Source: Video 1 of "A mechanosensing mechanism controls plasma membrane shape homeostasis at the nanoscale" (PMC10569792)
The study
The authors grow fibroblasts on a flexible, fibronectin-coated PDMS sheet, stretch the sheet equally in all directions and then let it go, which compresses the cells. They ask how the plasma membrane responds to this change in shape.

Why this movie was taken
It is part of the basic description of the membrane response, in a normal human dermal fibroblast with no drug or mutant protein reported. The cell expresses a GFP membrane marker (fluorophore fused to the palmitoylated end of neuromodulin, which targets it to the plasma membrane), shown in grey. Left: the cell; right: magnification of the red-boxed area. Printed labels give the stage (the first frame reads "Relaxed", the last "Release"). The paper's protocol is imaging at rest, then about 3 min at 5% stretch, then about 3 min after release, one image every 3 s, with a few seconds of refocusing after release. Fluorescence microscope, 60x water-dipping objective. Printed clock 00:00 to 09:00 min. Scale bar 20 µm (left panel).

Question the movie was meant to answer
Does the appearance of the labelled membrane change during stretch and after release, and if so where, when and for how long?

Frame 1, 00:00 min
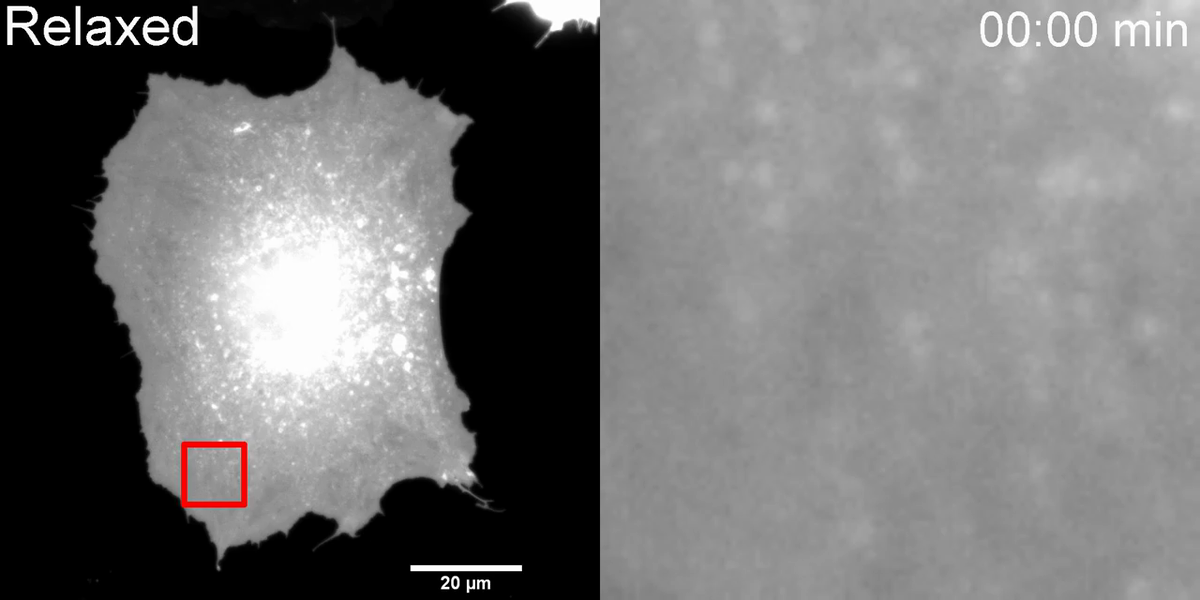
This dermal fibroblast is spread on fibronectin, which its integrins grip, so the ventral membrane and the actin cortex beneath it should follow the sheet when it is stretched. The concave edge spanning between protruding, probably adhesion-anchored corners suggests a cell under contractile tension, and short, thin processes project from the margin.

A lipid bilayer tolerates only a few percent of area strain before rupturing, while 5% stretch in both directions adds roughly 10% area. Cells generally cope by drawing on stored membrane, such as ruffles, small folds and caveolae, or by exocytosis. Release poses the opposite problem: the membrane must fit a smaller footprint and could fold, be internalised or slide over the cortex. The experiment probes which of these happens.

At rest, the palmitoylated GFP marker is almost even across the thin periphery, and the boxed region, about 11 µm wide, holds only faint, diffuse spots, perhaps vesicles or small membrane irregularities. This suggests no large folds there at this resolution. The marker also labels internal membranes: the saturated centre probably combines Golgi and recycling endosomes with greater cell thickness, and the surrounding puncta are probably endosomes or lysosomes. The flat periphery is therefore the best place to read surface changes.

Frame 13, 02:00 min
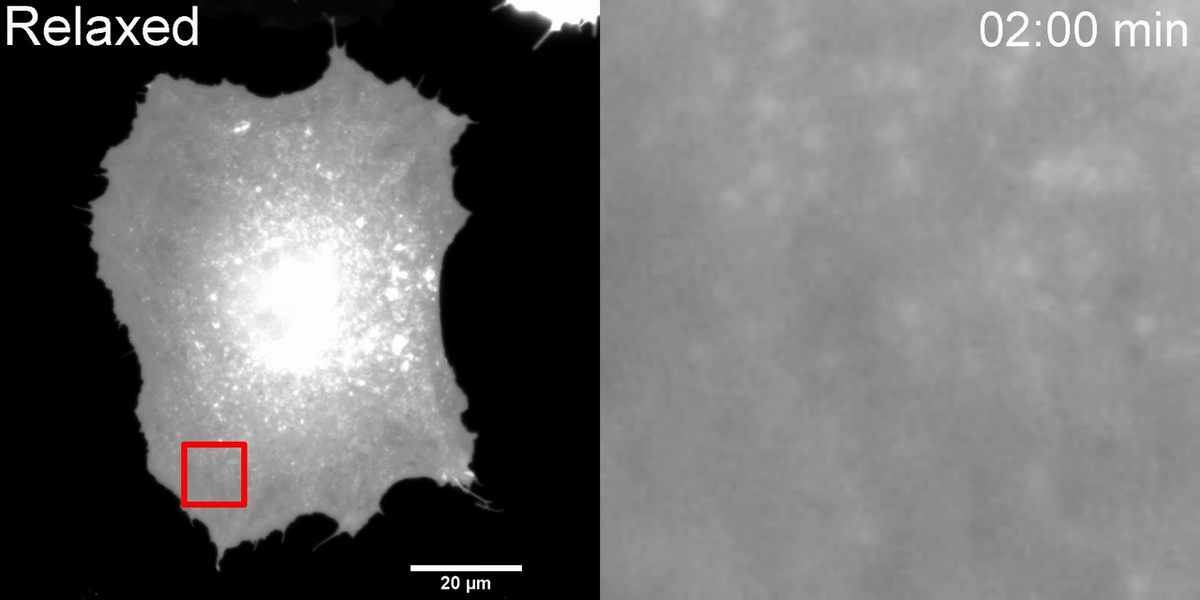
The resting fibroblast holds its membrane in a near-steady state: over two unstretched minutes its outline, concave edge and anchored corners barely shift, apart from slight remodelling of the margin and its fine processes. Adhesions and cortical tension are probably balanced, with ongoing endocytosis and exocytosis roughly matched so that surface area stays constant, though this marker cannot measure that flux.

In the boxed periphery, the palmitoylated GFP stays diffuse. One faint elongated patch and a few spots persist, while another spot fades, as expected if some are slow or tethered structures and others are vesicles that move or leave focus. No bright, discrete folds or invaginations appear. This sets the baseline: bright structures arising together after stretch or release would exceed the cell's spontaneous membrane turnover.

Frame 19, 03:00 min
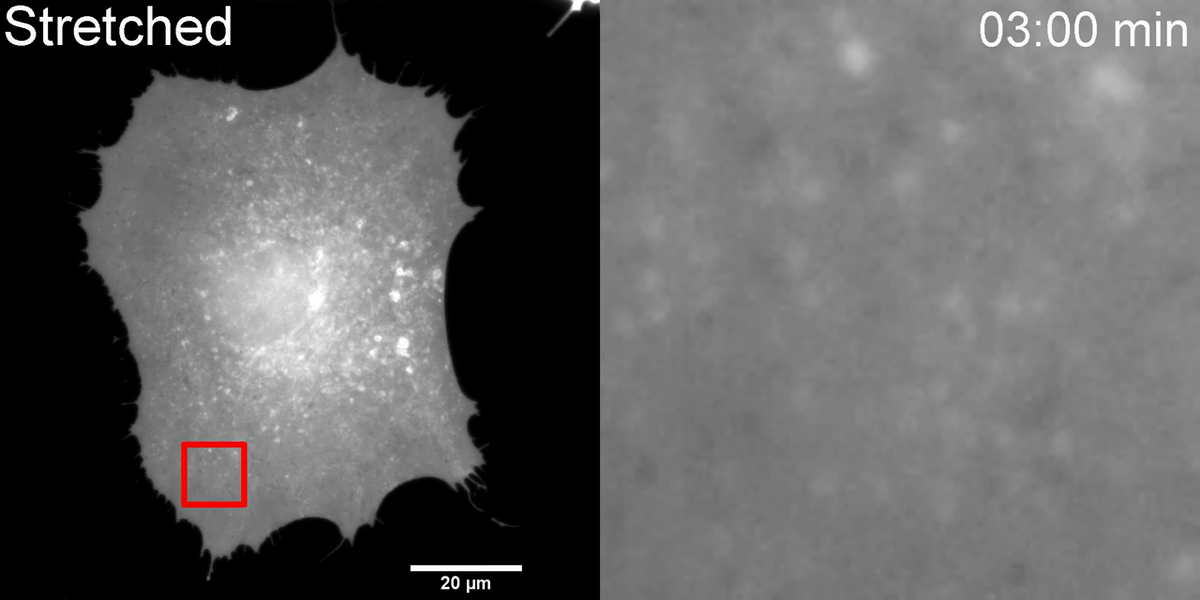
The fibroblast has followed the sheet at its anchored corners, which have moved outward and widened the cell by roughly 5%, so the adhesions are holding and transmitting strain. Its projected area, however, has grown only about 3.5%, well short of the roughly 10% that the sheet should gain, because the free margin between corners lags behind and is more deeply scalloped, with more pointed tips and thin processes. This fits higher tension along the free edge, and some processes may be retraction fibres left where the edge pulled back relative to the sheet.

The boxed membrane remains smooth, with no tears or folds. Its two brighter spots may be vesicles or fixed surface irregularities carried in as the cell shifted beneath the box. The peripheral marker signal is about a tenth lower, which is what opening of small membrane reserves would give by spreading the same label over more area, but a focus change could do the same, and neither the reserves nor added membrane is resolved here.

The central signal falls far more than 10% area strain would predict, so refocusing probably dominates there, perhaps with some flattening. It now reveals the nucleus, a compact juxtanuclear patch (probably Golgi or recycling endosomes) and ring-shaped vesicles, suggesting that much of the earlier central saturation was out-of-focus light.

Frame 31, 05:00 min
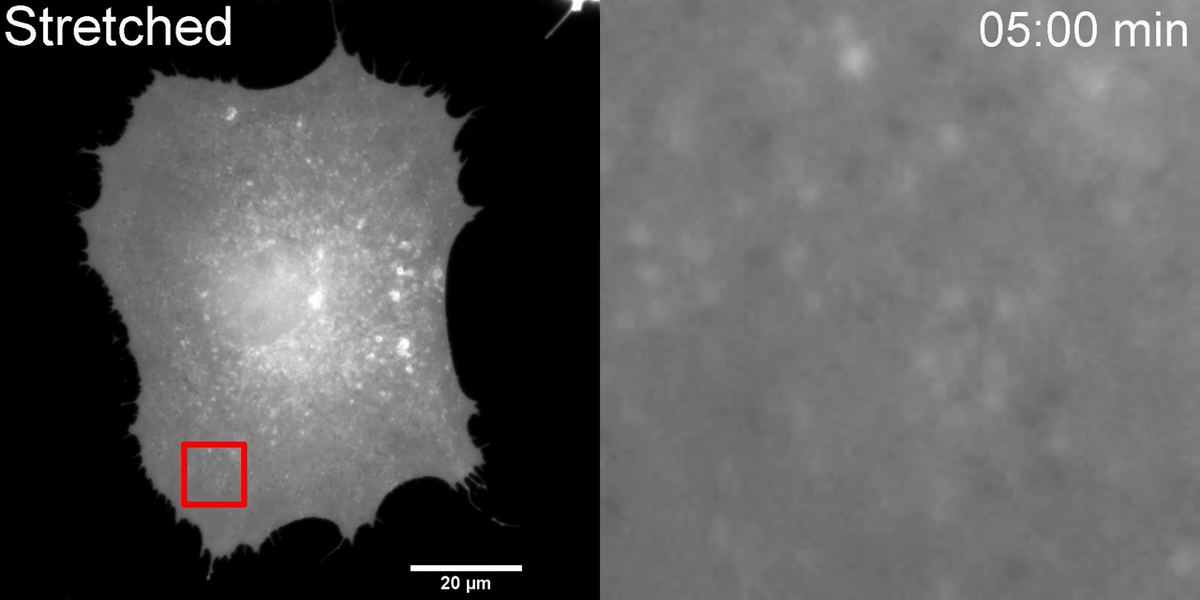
The stretched fibroblast holds its new shape: over two minutes its corners, scalloped margin and thin processes stay almost exactly in place. Its adhesions have therefore neither slipped nor let go visibly, and the edge has neither spread to fill the scallops nor pulled further in. Most accommodation was apparently complete by the first stretched frame.

The boxed membrane remains smooth. One spot persists in place and dims slightly, while its neighbour fades to a diffuse haze. A spot this stationary could equally be a tethered vesicle or a fixed surface irregularity. Toward the centre, small puncta rearrange while the large ring-shaped vesicles barely move, so trafficking probably continues.

In other cells, sustained stretch can promote exocytosis, and fluid-phase endocytosis drops during strain (PMC6181995). Any such change is invisible here, but it would matter on release, because both added membrane and unfolded reserves would then become surplus.

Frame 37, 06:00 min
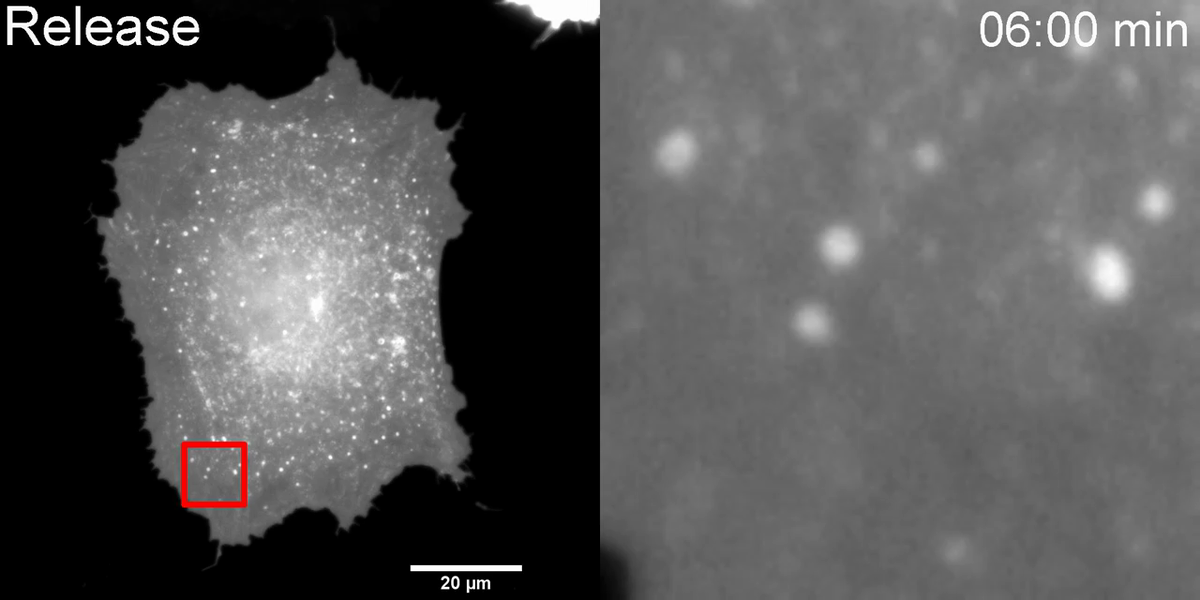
The fibroblast has been compressed by the release and now carries well over a hundred bright, compact membrane structures. Its projected area has dropped about 10% below the stretched value and roughly 6% below rest. A membrane fragment left on the sheet beside the cell is back at its resting position, so the sheet has recovered its original size, yet much of the margin lies 1–3 µm inside its resting line. The free edge had lagged behind the sheet during stretch, and the recoil carried it further inward. The scallops are shallower, so tension along the free edge has probably eased. The margin now cuts into a corner of the boxed region.

Inside the box, about five bright spots, roughly 0.5–0.8 µm across, stand in membrane that was smooth when stretched. Similar spots dot much of the cell body but are sparse in the outermost 5 µm or so. This far exceeds the resting turnover. Surplus membrane probably buckles locally where its attachment to the cortex yields, stacking more palmitoylated GFP into each point. In mouse fibroblasts such release-induced folds, called reservoirs, form passively, even without ATP, in places free of actin fibres and adhesions (PMC4490354).

Refocusing alone is unlikely to create such contrast in thin periphery, but rapid endocytosis remains possible. This view cannot show whether the spots bulge inward or outward; their lifetime should help separate folds from vesicles.

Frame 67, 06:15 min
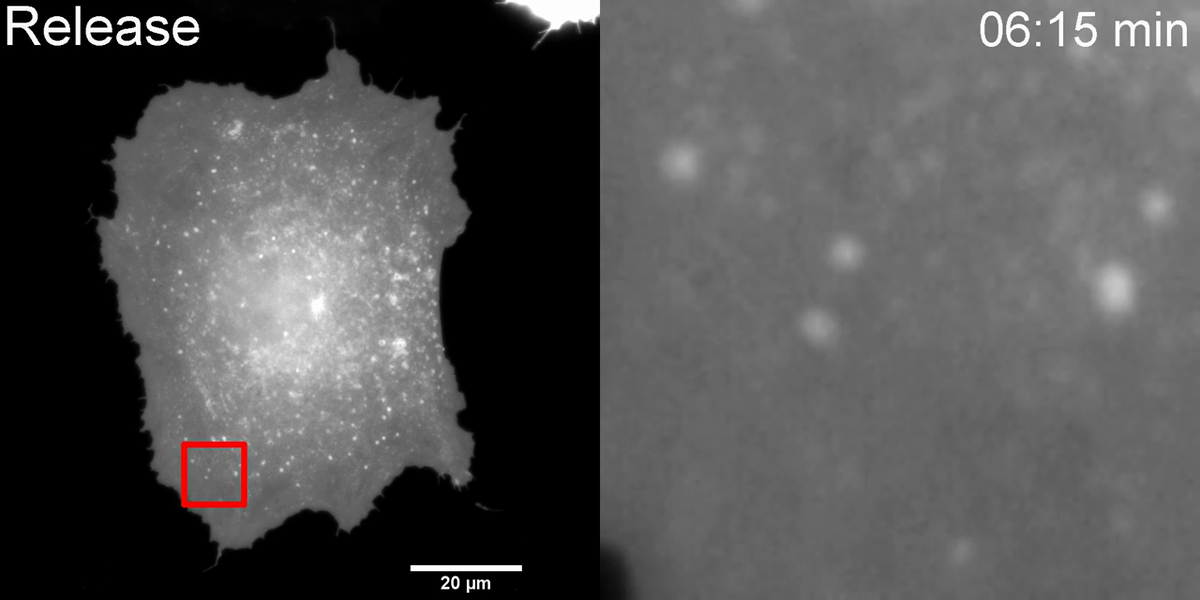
The fibroblast is already clearing its compression-induced structures and re-extending its margin, within seconds of release. In the boxed membrane, the palmitoylated GFP spots fade steadily in place. The small, dim spot has lost about two thirds of its contrast by 06:15, while the five brighter ones keep roughly 60–80%. The largest, oval one remains brightest because it began brightest; in proportion it fades about as fast as the others. Similar fading occurs across the cell body.

The spots keep their spacing, and none is seen splitting or travelling away. This favours surface folds flattening back into the surrounding membrane over endocytic vesicles, though pinching off and sinking out of focus is not excluded. The whole membrane dims only about 2%, so bleaching does not explain the loss. In mouse fibroblasts, reservoir resorption needs ATP and is slowed when actin is depolymerised (PMC4490354), so cortical actin probably helps flatten them here.

Meanwhile much of the margin moves outward, in places by about 1 µm, and the cell regains over 2% of its projected area in 15 s. The upper tip, already a blunt lobe on release, rounds a little further. Actin-driven protrusion is the likely cause, though elastic recovery of the edge could contribute, and either would take up some surplus membrane and help pull the folds flat.

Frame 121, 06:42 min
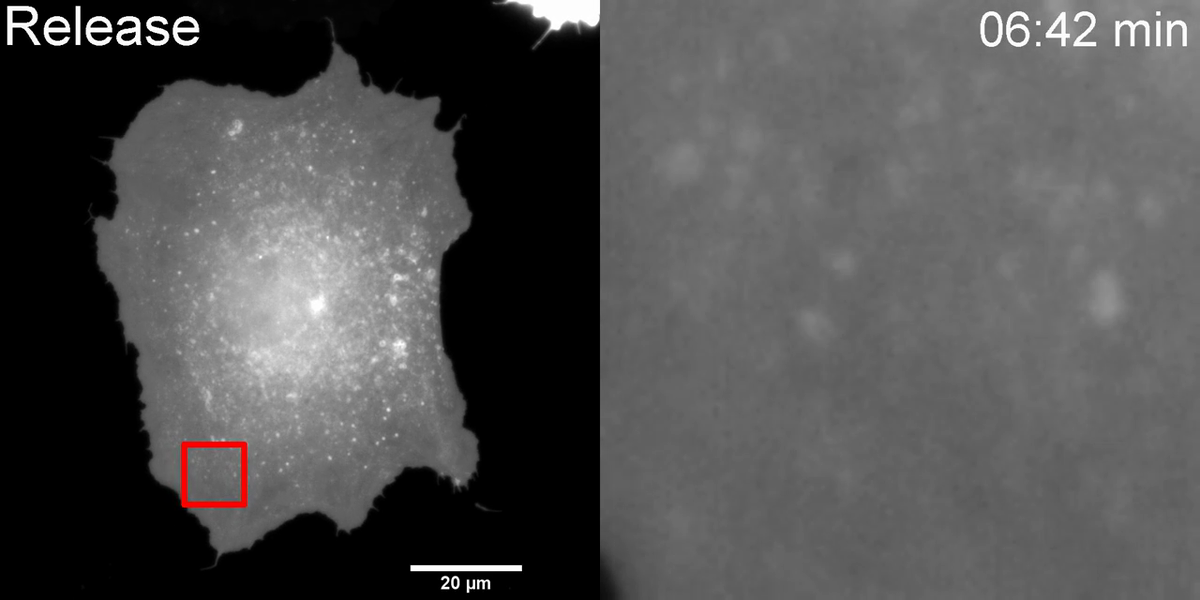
The fibroblast continues to flatten its compression-induced structures in the boxed periphery, roughly 40 s after release. The bright palmitoylated GFP spots are down to about half their initial contrast by around 06:24, and by 06:42 the compact ones keep about a fifth to a third and the oval one about a third, as a dim, narrower patch. The fading slows as it proceeds, as expected of a roughly exponential decay. The surrounding membrane dims only about 4%, so bleaching cannot explain the loss. No spot visibly splits or travels away, which further favours folds reopening into the surface, though sinking out of focus remains possible. Many small spots fade across the cell body too, with a typical half-life near 27 s, whereas the clusters beside the concave edge persist and probably include endosomes.

Meanwhile the cell edge keeps spreading: its upper-left shoulder fills out and rounds, the lower-right corner bulges, and the margin advances across the corner of the box. The cell has now regained about 180 µm² of projected area since release, some 60% of its shortfall from rest. Actin-driven protrusion probably re-extends the cell and could use membrane released by the folds; the two run at the same pace, which fits a link without proving one. The upper tip has narrowed back to a point.

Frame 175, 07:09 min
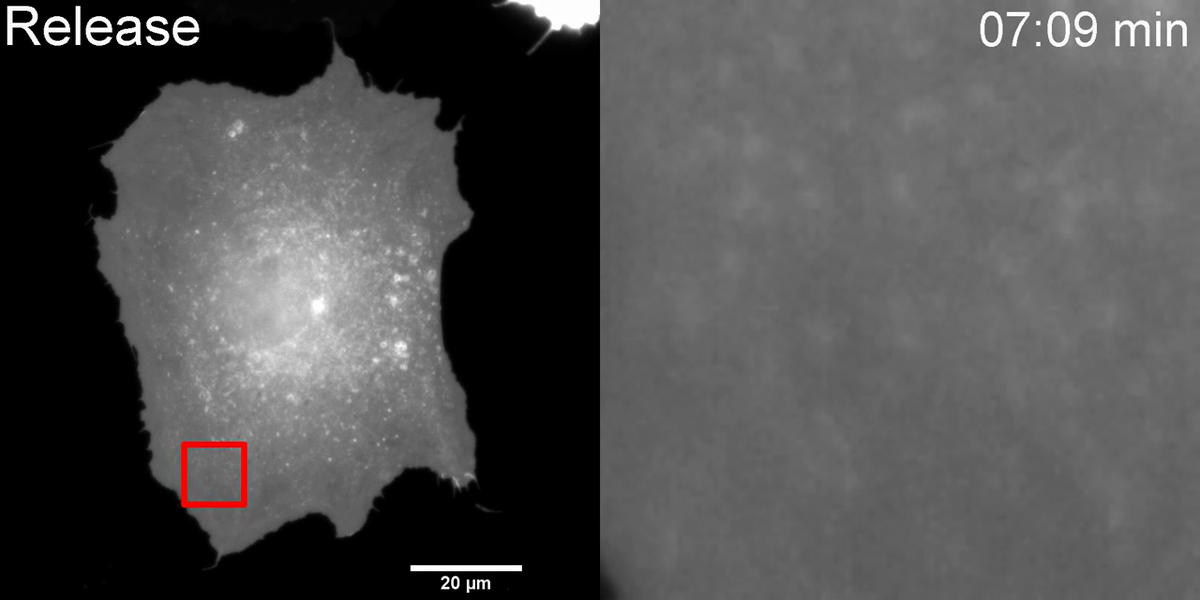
The fibroblast completes the visible clearing of its compression-induced structures in the boxed periphery, about 70 s after release. The compact palmitoylated GFP spots merge into the background by about 07:00. The larger oval one, the last to go, dims in place, is only a trace at 07:03 and is lost by 07:09, leaving faint mottling like that at rest. Because it began brightest, it would outlast the others even at the same rate of decay. The smooth fading without fragments still favours flattening, though internalisation out of focus remains possible; in other cells, endocytosis rises briefly after strain is released and subsides within about 90 s (PMC6181995). Between the nucleus and the lower margin some puncta are still visible. Ring-shaped vesicles beside the concave edge persist as small spots fade elsewhere, supporting their identity as a separate, probably endosomal population.

The margin's re-extension levels off as the folds disappear. The upper-left shoulder straightens above the notch that has been there since release, and the indentation above the lower-right bulge fills in while the bulge itself settles back about half a micrometre. The cell has gained about 200 µm², or 4–5%, since release and keeps it, so lasting edge advance can account for part of the recovered membrane. The area stays about 2% below rest, so some surplus may also be endocytosed or held in folds too small to resolve. A fine process begins to extend from the lower-right corner.

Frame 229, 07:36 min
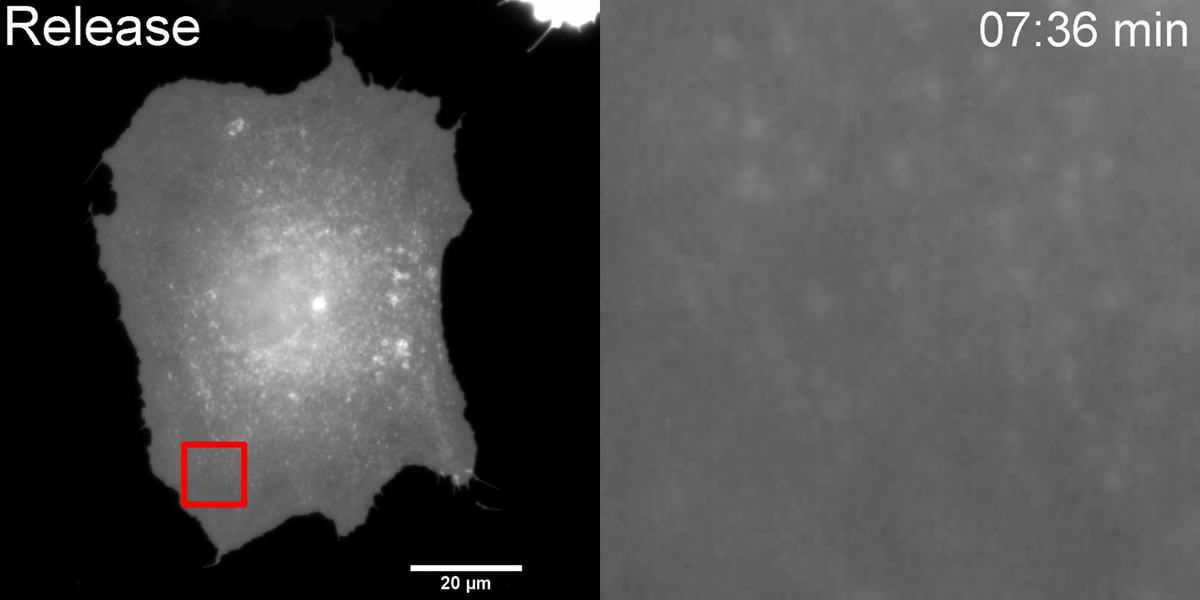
The fibroblast's boxed membrane has returned to a quiet state about 90 s after release. No compression-induced structure reappears, so the clearance was not a brief loss of focus, and the cell is not visibly forming new folds to hold residual surplus. What remains is faint mottling, including a weak, irregular patch and a few dim spots that keep roughly the same positions from frame to frame. These are probably small surface irregularities or tethered vesicles, like those at rest, although shallow remnants of folds cannot be excluded.

In the cell body, the few discrete puncta left between the nucleus and the lower margin become fainter, suggesting slower clearance there, while the bright clusters beside the concave edge persist and shift slightly, as expected of endosomes. The overall projected area has stopped growing and the corners hold, but the cell now pushes out two long, thin processes. One lengthens from the lower-right corner from about 2 to 5 µm and another grows from the upper corner of the upper-left notch to about 5 µm. They extend at roughly 0.1–0.2 µm/s from an edge that is not retreating, so they are probably actin-driven filopodia rather than retraction fibres. Broad spreading has thus given way to local probing of the edge.

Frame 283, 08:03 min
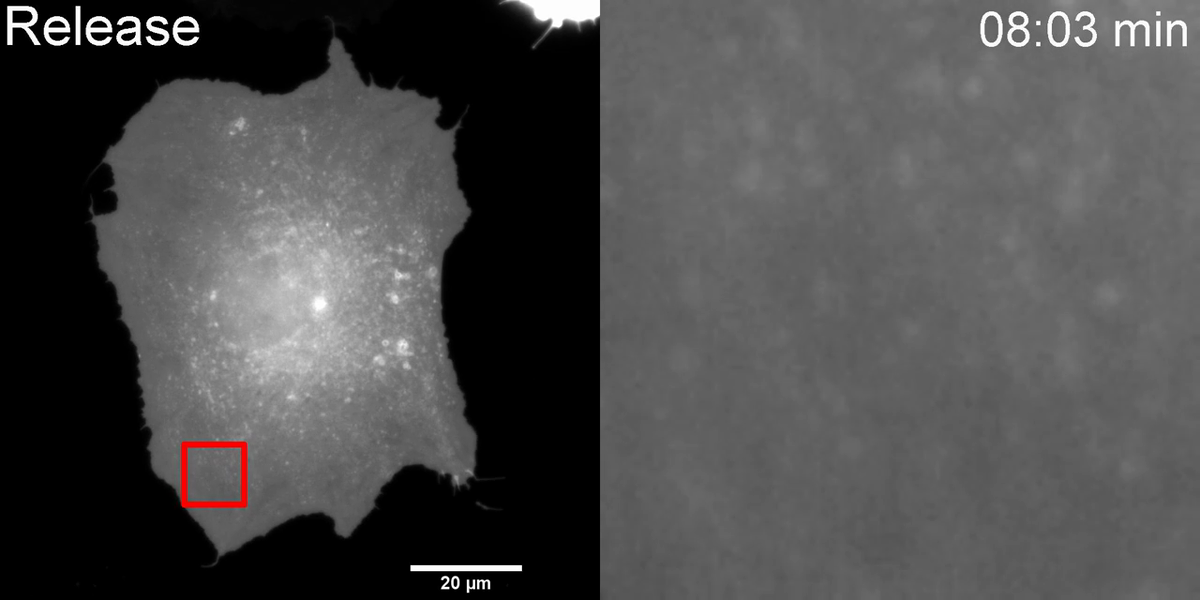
The fibroblast keeps its boxed membrane in a resting-like state about two minutes after release, showing that the loss of compression-induced structures is stable. The palmitoylated GFP forms only faint mottling. One weak spot stays almost in place and varies in contrast, while another appears only in the final frame; both are far dimmer than the structures seen just after release. They could be vesicles passing through focus, a tethered vesicle or a small surface irregularity, and they do not amount to a second wave of folding.

The cell is still probing at its edge. At the upper-left notch, the thin process from the upper corner lengthens to about 7 µm by 07:51, then swings inward and overlaps a shorter process from the lower corner at 07:57–08:00, so that the mouth of the notch looks closed for a moment. By 08:03 the two are apart again. A third short process grows from the floor of the notch. The lower-right process also keeps its length while it swings round. Processes that sweep freely like this are not fixed to the sheet along their length, so they are probably filopodia and not membrane spreading along old attachments. Projected cell area does not change, so they add too little to be a sink for the folds' membrane. The corners hold, and the ring-shaped vesicles beside the concave edge persist, again as expected for endosomes rather than release-induced folds.

